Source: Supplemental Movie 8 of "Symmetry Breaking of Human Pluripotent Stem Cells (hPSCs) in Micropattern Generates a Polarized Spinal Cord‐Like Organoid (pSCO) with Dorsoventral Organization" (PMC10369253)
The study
The authors grow human embryonic stem cells (H9) on circular Matrigel spots printed on glass coverslips, treat them for 3 days with SB431542 (10 µM) and CHIR99021 (3 µM, activates Wnt signalling) in neural induction medium, then detach the colonies and culture them in 3D. They vary the spot diameter from 150 to 700 µm; 350 µm is the standard size.

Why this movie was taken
It is part of the test of how pattern size affects the colonies while still attached. Two colonies are shown side by side, labelled 500 um (left) and 700 um (right), the pattern diameters. Imaging is bright field without fluorescent markers, apparently with a 4x objective in an incubator. Printed labels: one frame per hour, 24 h recording. The exact treatment day is not printed; it is probably the third day. A white scale bar is in each panel; its length is not printed.

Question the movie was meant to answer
How does the shape of colonies on these larger patterns change over 24 h, and does it differ between the two sizes?

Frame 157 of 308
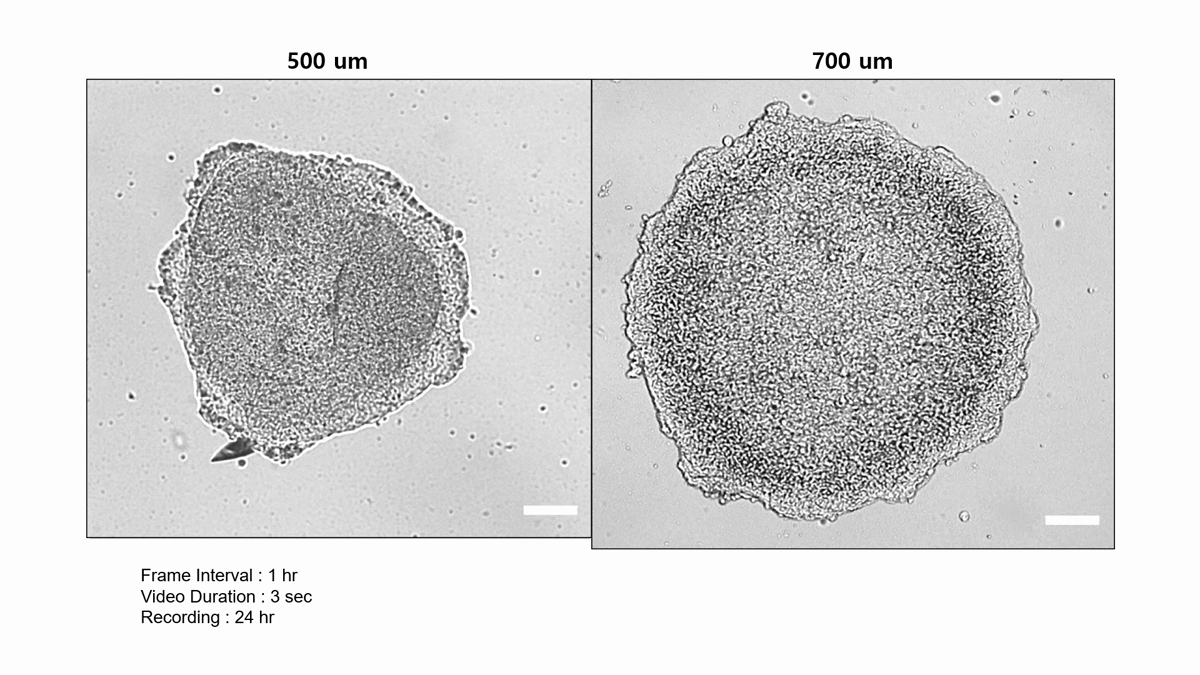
Each colony is a confined epithelial sheet of human embryonic stem cells, held to a Matrigel spot by integrins and to one another by cadherin junctions. SB431542 blocks Activin/Nodal/TGF-β receptors while CHIR99021 inhibits GSK3 and stabilises β-catenin; in other work this combination pushes pluripotent cells toward caudal neural progenitors. Because cells divide within a fixed area, they must crowd, thicken, spill over or buckle, while actomyosin tension pulls against adhesion at the rim. The movie tests whether spot diameter changes how that balance plays out.

The 700 µm colony is still a broad, nearly round sheet. Its cells look densest or most piled up in a darker ring inside the edge, around a paler, presumably thinner centre, and a thin, ruffled margin spreads outside the ring. In bright field, darkness reflects thickness and scattering, not cell identity.

The 500 µm colony has already lost radial symmetry: its outline is angular, and a compact, darker domain with a sharp curved border sits against one side. This is probably a thickened or folded-over part of the sheet, though one focal plane cannot tell which. Rounded cells line its thin rim, perhaps loosely attached or dying. What produced this asymmetry is not yet visible.

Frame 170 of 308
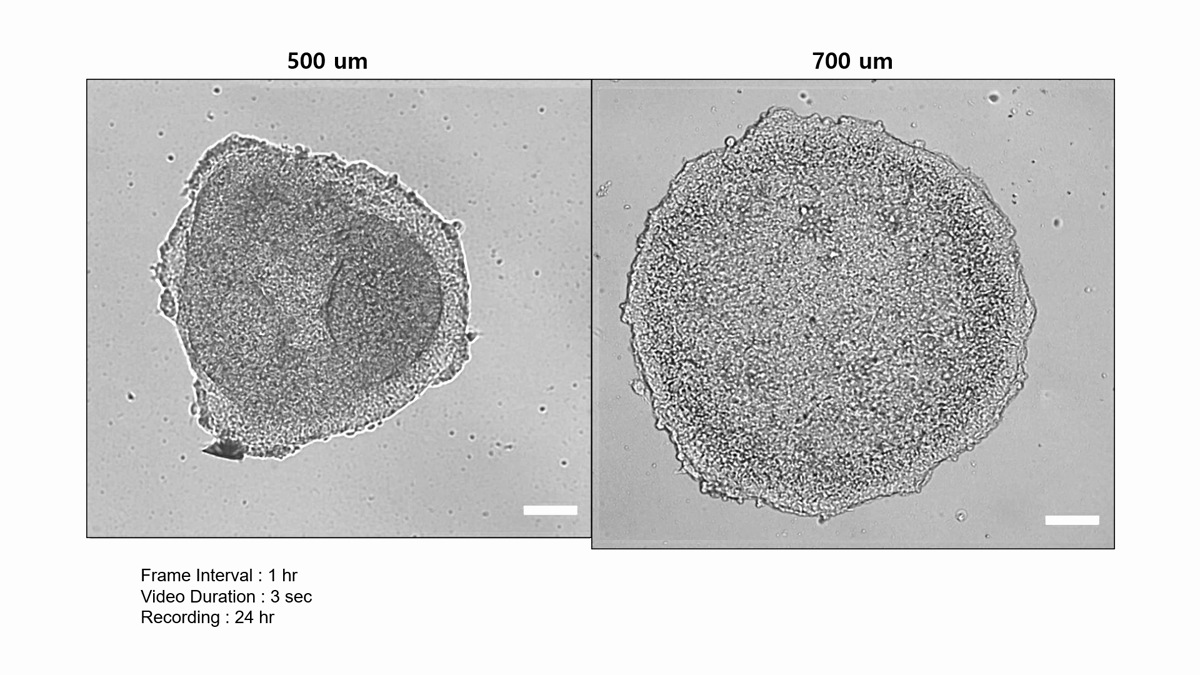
The 500 µm colony is probably still compacting: its cells seem to be gathering into thick tissue while the colony stays anchored at its rim. The dense domain near one side keeps its position but gains a sharper, more curved inner border. Dense tissue also darkens across the opposite half, leaving a paler, probably thinner area between them. Because the outer outline barely moves, the likely process is internal redistribution, with actomyosin tension and crowding bending or piling up the sheet rather than detaching it. A fold and a multilayered mound remain equally possible.

The 700 µm colony stays round and spread, with no comparable compact domain. Its edge becomes somewhat smoother, which suggests small local adjustments in protrusion and adhesion, and a few small dark clusters, perhaps rounded or extruded cells, stand out in the interior.

The dark ring fades abruptly together with a change in background brightness, so my earlier reading of it as thicker tissue is less secure.

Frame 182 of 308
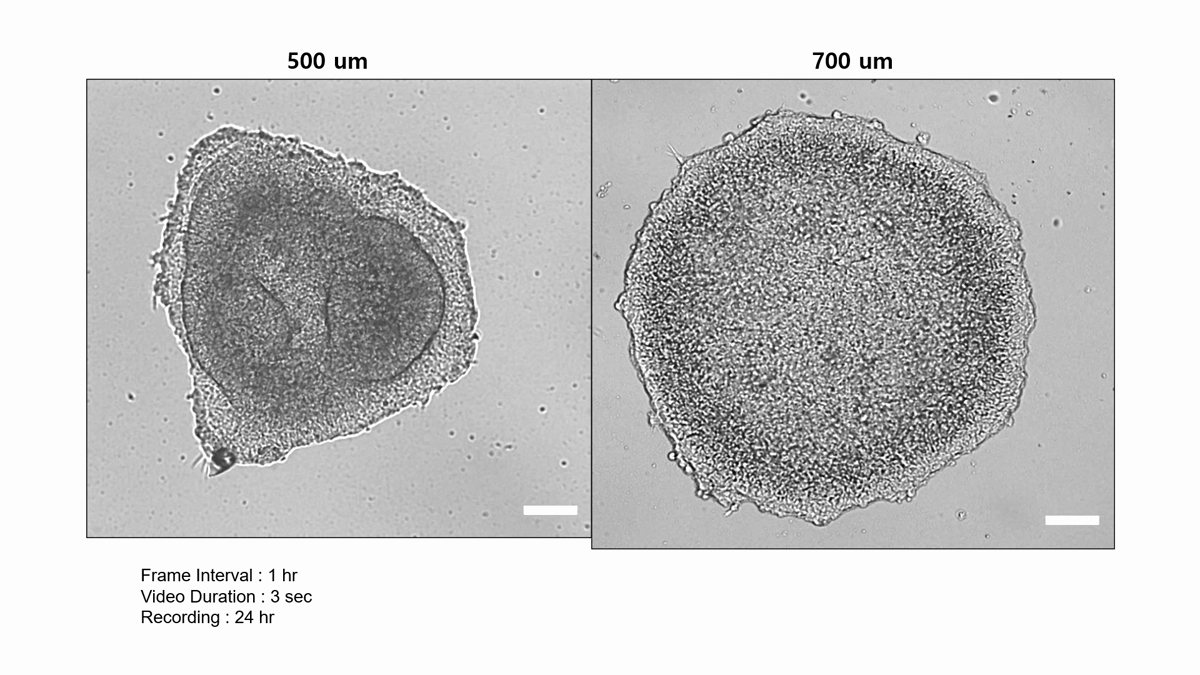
The 500 µm colony is now remodelling from two sides: its dense tissue gains a second sharp, curved border in the opposite half, facing the original one across a paler strip. Two opposed margins fit an epithelial sheet bending or rolling inward better than a single random mound, probably through actomyosin contraction and crowding, though stacked layers around a hollow could look similar. The dense mass also stands out more clearly from a thin rim that has crept slightly outward with fine spikes. Peripheral cells therefore still adhere and spread while the interior compacts, so the thickening does not require the colony to detach.

The 700 µm colony keeps its round footprint, but a broad dark ring builds progressively inside its thin edge, leaving a paler centre. This gradual return restores support for my first reading of thicker, crowded peripheral tissue, although illumination may contribute. It shows no sharp internal border, so any thickening has not become a visible fold.

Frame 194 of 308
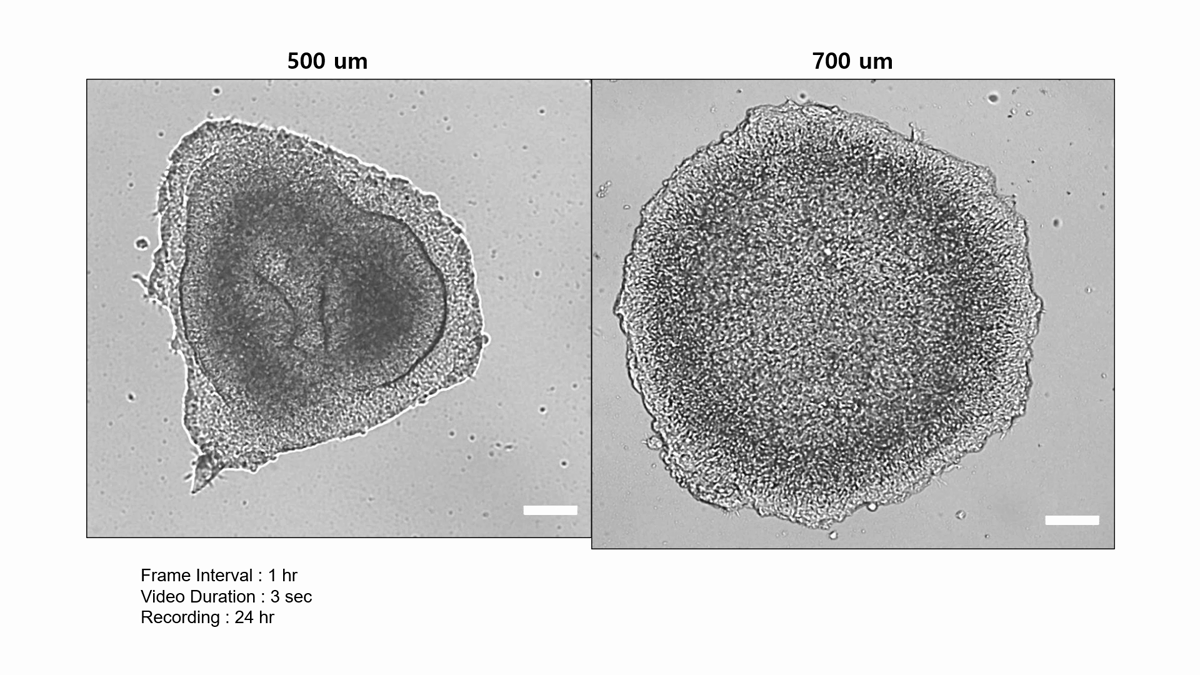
The 700 µm colony now seems to be separating into a spreading margin and a thickening interior, as the smaller colony did earlier. Its dark ring shifts steadily inward and closes in on the paler centre, while the paler band outside it widens and the edge creeps out slightly. Steady inward movement fits tissue gathering centrally better than a lighting change. Texture near the margin becomes radially streaked, perhaps because cells are stretched or tilted between contracting interior tissue and a rim still gripping the substrate. A steepening dome-shaped surface that bends light could also look like this. No sharp fold has formed.

The 500 µm colony continues to compact: tissue darkens behind both inner borders, which sharpen and converge toward one end, and the paler strip between them loses about a third of its width. That favours facing lips around a cleft or hollow over two separate mounds, but closure is not shown. The outer curved border holds still while the thin rim persists and spreads. At one corner, rim cells with fine spikes hold a glassy, straight-edged shard that has been there since the start and keeps turning over. It is probably inert debris that the cells grip and rotate, so its pointed outline says nothing about tissue shape, although it could snag the colony there.

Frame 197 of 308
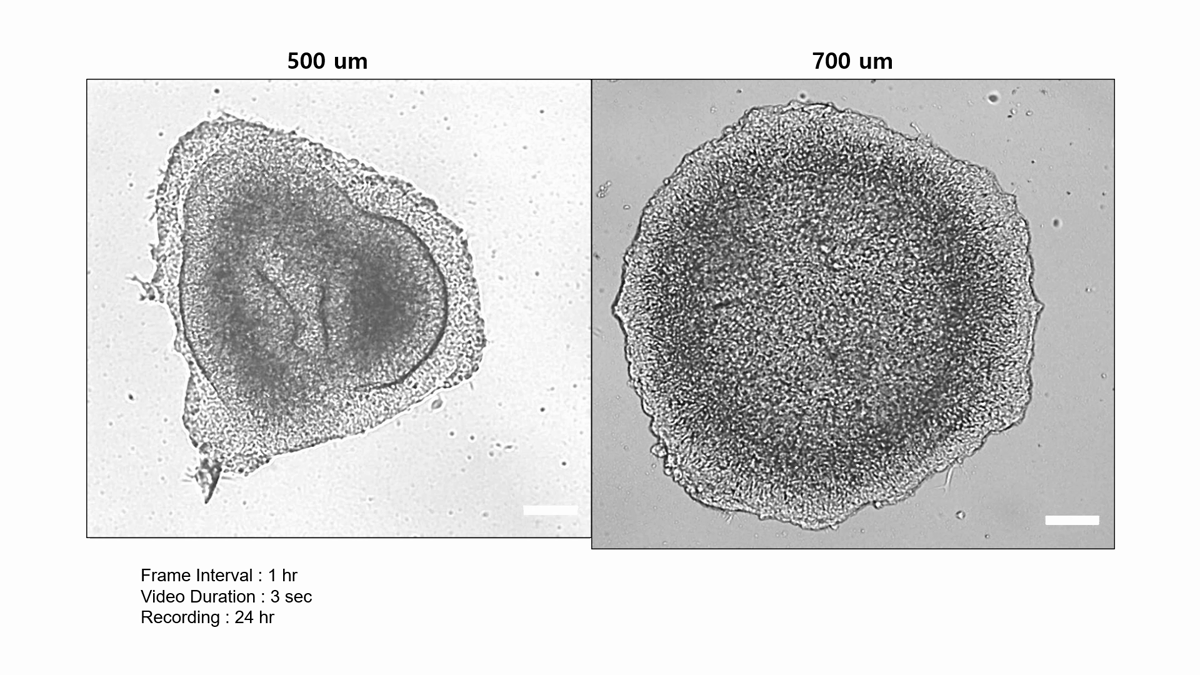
The 500 µm colony holds its folded architecture over this step. The two inner borders, the outer curved border and the dense tissue behind them stay in place although the illumination brightens sharply, so they are real features of the tissue. The inner borders draw no clearly closer within this hour, which gives no evidence of closure but is too short to show that the cleft is stable. The rim remains spread. The glassy shard at one corner is still held among spiky rim cells and sticks out beyond them. A single cell now lies just outside the lower edge, but its origin is unclear.

The 700 µm colony probably continues to gather tissue inward, as its dark ring stands out more strongly inside a pale, radially textured margin. Small points sharpen on opposite sides of its edge, consistent with adhesion sites resisting tension. A short dark line appears inside the ring on one side; it could be a first crease, but a stray cell or debris could look the same, so it needs to persist.

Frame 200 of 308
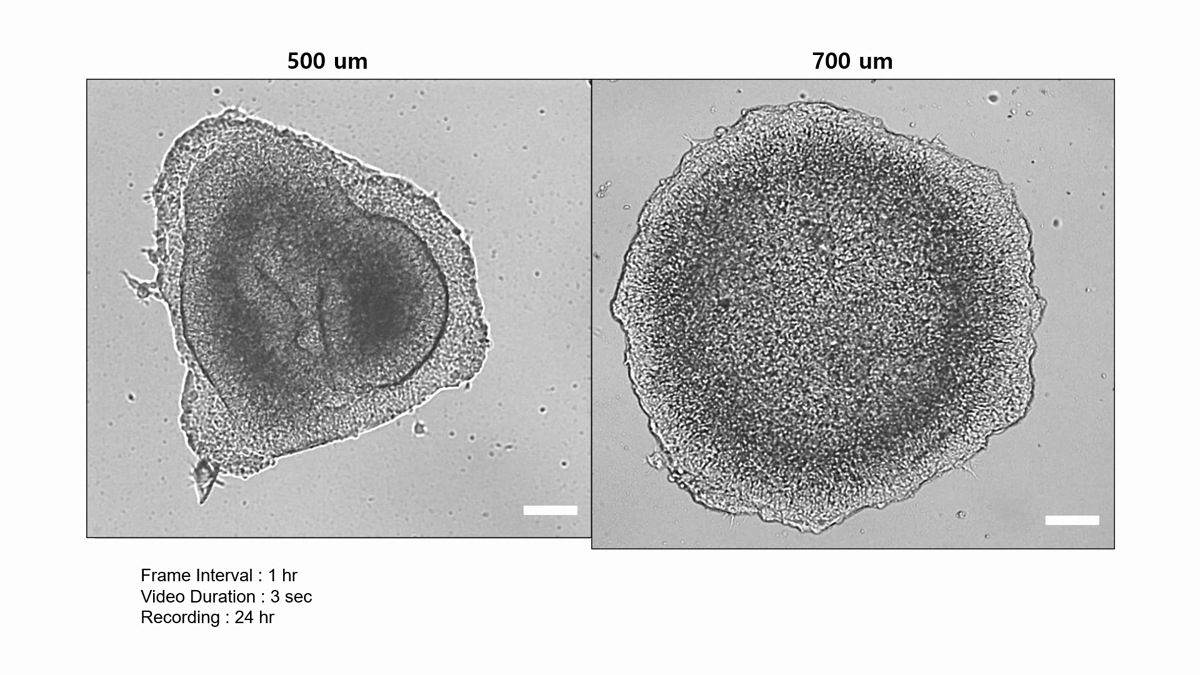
The 500 µm colony resumes closing its cleft. Along the middle of the cleft the inner borders draw together by roughly a sixth in this hour, and the lower end of one border curves toward the other, partly outlining a small pale pocket. The upper ends remain well apart. If these are lips of a folded sheet, they are probably bending together toward one end first, but a slight focus change could also reveal this curve, and fusion is not shown. The outer curved border and spread rim stay put, so adhesion still resists inward tension. The lone cell has moved farther from the lower edge while nearby particles stayed still; its spiky outline suggests crawling, though passive displacement is possible.

The 700 µm colony retains its dark ring, paler centre and anchored, pointed margin. The short line inside its ring has shrunk to a compact dark spot at the same place. A feature that changes from streak to spot without moving fits a cell or piece of debris held in the sheet better than a first crease.

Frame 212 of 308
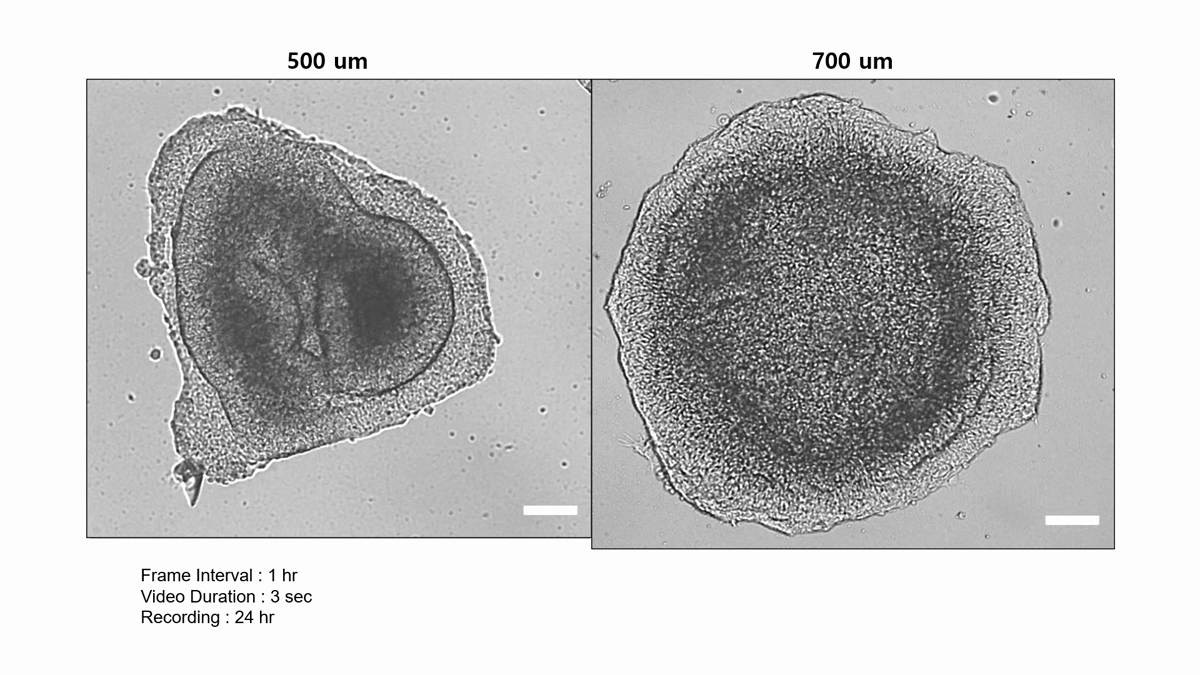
The 700 µm colony is probably starting to form a structural boundary between its compacting interior and its spreading margin. A smooth, curved dark line becomes clear along one side at about 17 h, just outside the dense ring, and a fainter trace follows on the opposite side. The line builds over successive frames and follows the tissue contour, so a step or early fold at the edge of thickened tissue is more likely than debris. The small dark streak inside the ring keeps coming and going at one fixed spot without lengthening, which supports a trapped cell or debris there. The ring also becomes uneven, densest near the new line and on the opposite side. The margin meanwhile flattens into broad lobes and still grips the substrate, so compaction here resembles a later version of what the smaller colony did. A single cell with long processes works along its edge.

In the 500 µm colony, the outer border sharpens and extends around the dense lobe, while the inner borders come closer midway. The pale pocket persists as a small triangle, making a passing focus effect less likely, but fusion is not shown. Along one side spiky rim cells retract and round up, and a rounded cell now lies free beside them. At the lower edge a cell with a trailing process appears on the margin nearest to where the lone cell had been, so that cell probably crawled back and rejoined the sheet.

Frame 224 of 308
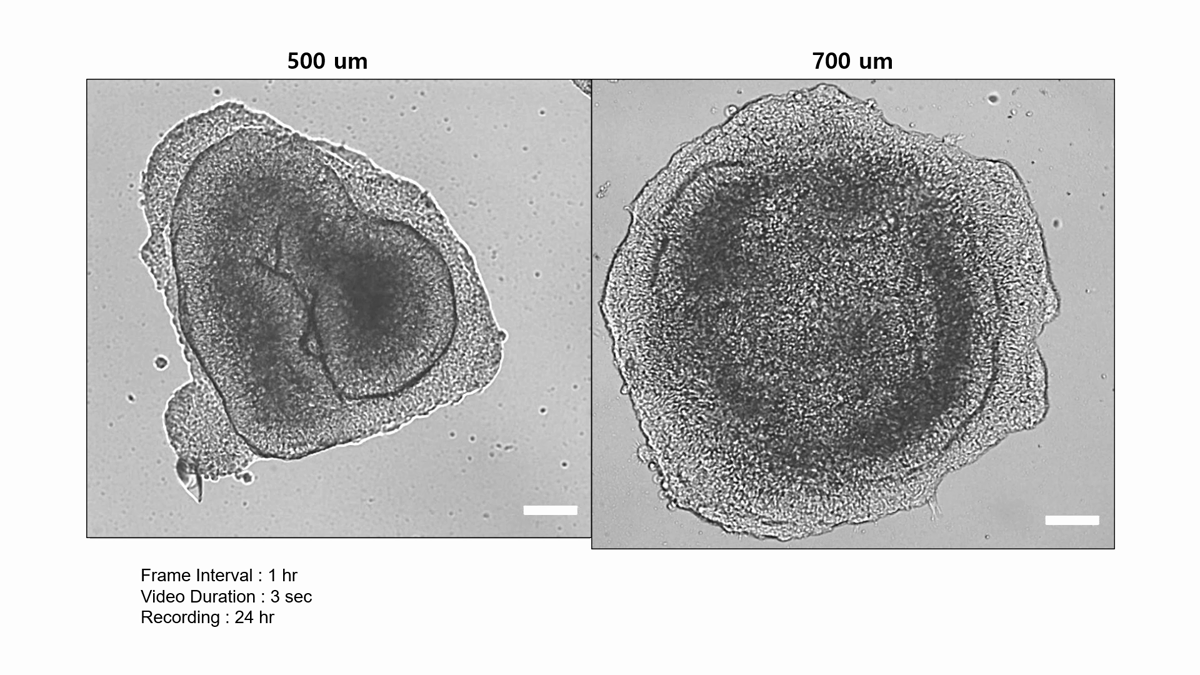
The 500 µm colony closes much of its cleft and becomes a more distinct tissue mass. The inner borders approach until, by about 22 h, they form a nearly continuous branched seam along their middle, with only small pockets left between them. This supports folded lips being pressed together by crowding and contraction, although contact does not prove fusion. The outer border now continues around the lower end of the mass and reaches the colony's edge there. The tissue near the corner stays outside it as a thin, rounded lobe behind a narrowed neck. The shard sits at this lobe's tip, so compaction probably draws in the main mass while the lobe stays attached to the substrate, perhaps helped by that snag. The colony's footprint, which had been growing, now levels off.

The 700 µm colony strengthens its boundary at both sites. The first curved line lengthens and the trace on the opposite side darkens into a second, favouring a colony-wide step or fold over a local defect. The dense ring breaks into unequal patches and tissue darkens within the centre, so inward gathering is becoming asymmetric. Its lobed margin still spreads. At the lower edge a rim cell throws out a fan of fine processes, and another cell with processes stays close outside the margin, so a few edge cells behave as single, exploring cells.

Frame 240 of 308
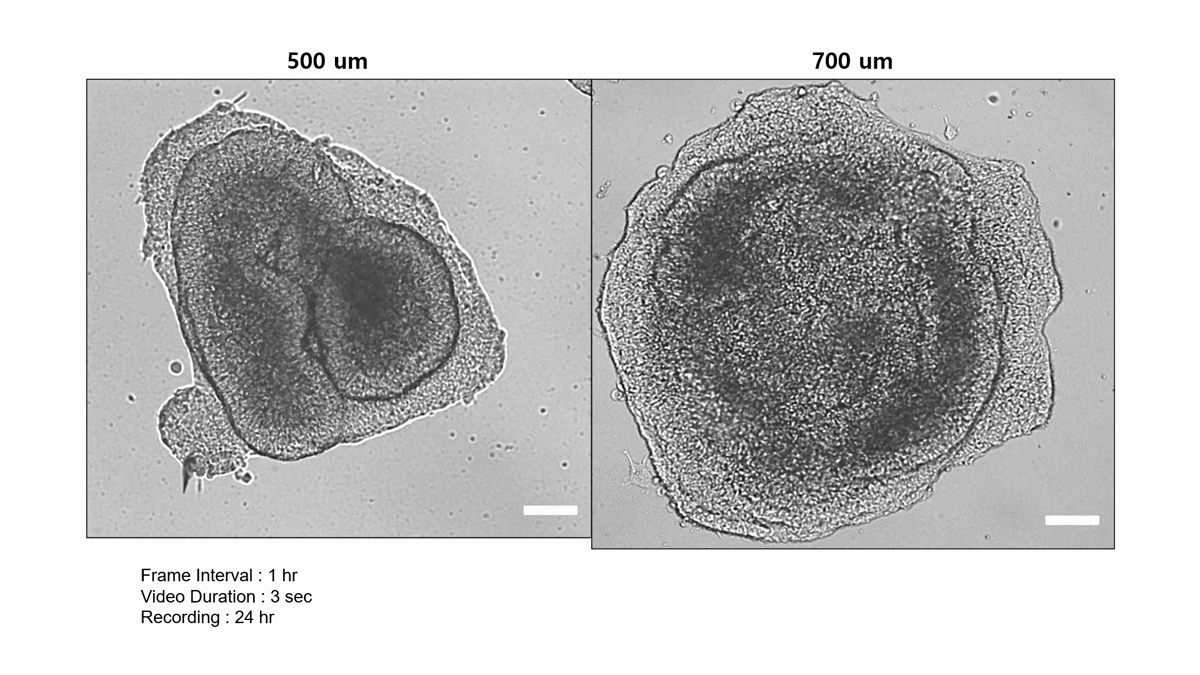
The 700 µm colony is now resolving into a compact central mass and a thin, attached skirt. Its two separate boundary lines lengthen along the tissue contour and join across the upper side, so one border encloses much of the interior, though it stays faint around the lower side. This strengthens the case for a colony-wide step or fold, probably where crowded, contractile tissue rises from cells still gripping the substrate. A fainter line also persists inside the dense ring on one flank; it could be an inner lip like those in the smaller colony, but it is not yet a clear fold. The skirt is still spreading, while the fan of processes at its lower edge is withdrawn, probably by local retraction. The cell that has lingered at the opposite stretch of the rim flattens out beside it with several long processes, one still reaching the margin, so it is behaving as a migratory cell.

The 500 µm colony largely holds its shape, but only two new hourly images of it are shown here before its picture freezes, so this cannot tell whether closure has slowed. Its lips stay in contact along the seam and small pockets remain; fusion is unproven. The corner lobe rounds and its neck narrows a little more as the main mass draws away, but it stays attached.

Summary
Two attached sheets of human embryonic stem cells, treated with SB431542 and CHIR99021, changed from flat colonies into apparently thickened masses with thin, spread skirts. The likely mechanism is crowding by division plus actomyosin contraction inside, opposed by integrin adhesion at the rim. None of these forces was measured. From frame 157 the two recordings play side by side with three movie frames per hourly image; new images end at frame 230 for the 500 µm colony (24 h) and 233 for the 700 µm one, and the picture is frozen after that.

The 500 µm colony was already angular, with one dense domain, at the start (frame 157). By about 7–8 h (182) it had two facing inner borders, probably the lips of a fold. The gap between them narrowed over the following hours, enclosing a small pocket by about 14–18 h (200, 212), and by about 22 h (224) they met along much of their length in a branched seam between two dense masses.

The 700 µm colony stayed round and flat for longer. A dark ring was visible at 157, faded with a change in brightness at 1 h, rebuilt by about 8 h (182) and moved inward by about 12–13 h (194–197). A boundary line was clear at about 17 h (210) and largely enclosed the interior by the end. Neither colony detached.

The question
The movie answers this partly. Both colonies reshape in the same general way: the interior compacts and gains a sharp border while the skirt spreads (157 versus 240). The 500 µm colony becomes a two-lobed, apparently folded mass with a central seam (182, 212, 224). The 700 µm colony remains a broad, roughly round plateau with unequal dense patches, a later border and no clear central cleft (212, 240). Neither sends out a projecting column. In a companion movie of smaller colonies, probably the standard size, a single mound rises and extends past the colony's edge as a rounded column within 27 h. Fixed day-3 colonies in another companion movie fit the same trend: a tilted SOX2 mound at 350 µm, a low mound at 500 µm and a nearly flat disc at 700 µm. The difference in timing and form is therefore clear for these two colonies and agrees with the fixed series. Attributing it to diameter alone is still not secure: there is one filmed colony per size, the smaller one starts asymmetric, and a single focal plane cannot prove folding.

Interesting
1. The rim spreads while the interior contracts. Both footprints grow by about a quarter in area, roughly a tenth in diameter; the 500 µm colony levels off after about 20 h, while the 700 µm one is still growing at the end. The skirt may differ in identity: in the fixed day-3 colonies of the companion movie, T (Brachyury) marks the rim and base and SOX2 the raised interior, and a review describes mesodermal cells at the outer edge of similar spinal cord colonies [PMC9458954]. No marker is seen here, so I am confident of the spreading but not of its cause. A live T reporter with fibronectin and laminin staining would test whether T-positive cells spread and lay down matrix.

2. Dense tissue divides into several centres: two lobes in the 500 µm colony and uneven patches in the 700 µm one. In other neural micropatterns, flat layers become multilayered discs and single rosettes form best on small spots, 150 µm for spinal tissue [PMC6205811]. Large sheets may likewise fold at several sites and later make multiple lumens. I am moderately sure of the patches and unsure about lumens. Confocal imaging of ZO-1 and N-cadherin, with replicates and blebbistatin, would show whether contractile folds form there.

3. A corner lobe of the 500 µm colony is left behind a narrow neck, and spiky single cells work along the edges of both colonies; one near the 500 µm colony moved away and probably rejoined within hours. A glassy shard, probably debris, sits at that corner from the start, so the lobe may reflect a snag rather than a special cell state. Strong local adhesion or a partial epithelial-to-mesenchymal change remain possible, with low confidence. Shard-free replicates and live tracking with E-cadherin and SNAI2 reporters would separate snagging, migration and passive shedding.

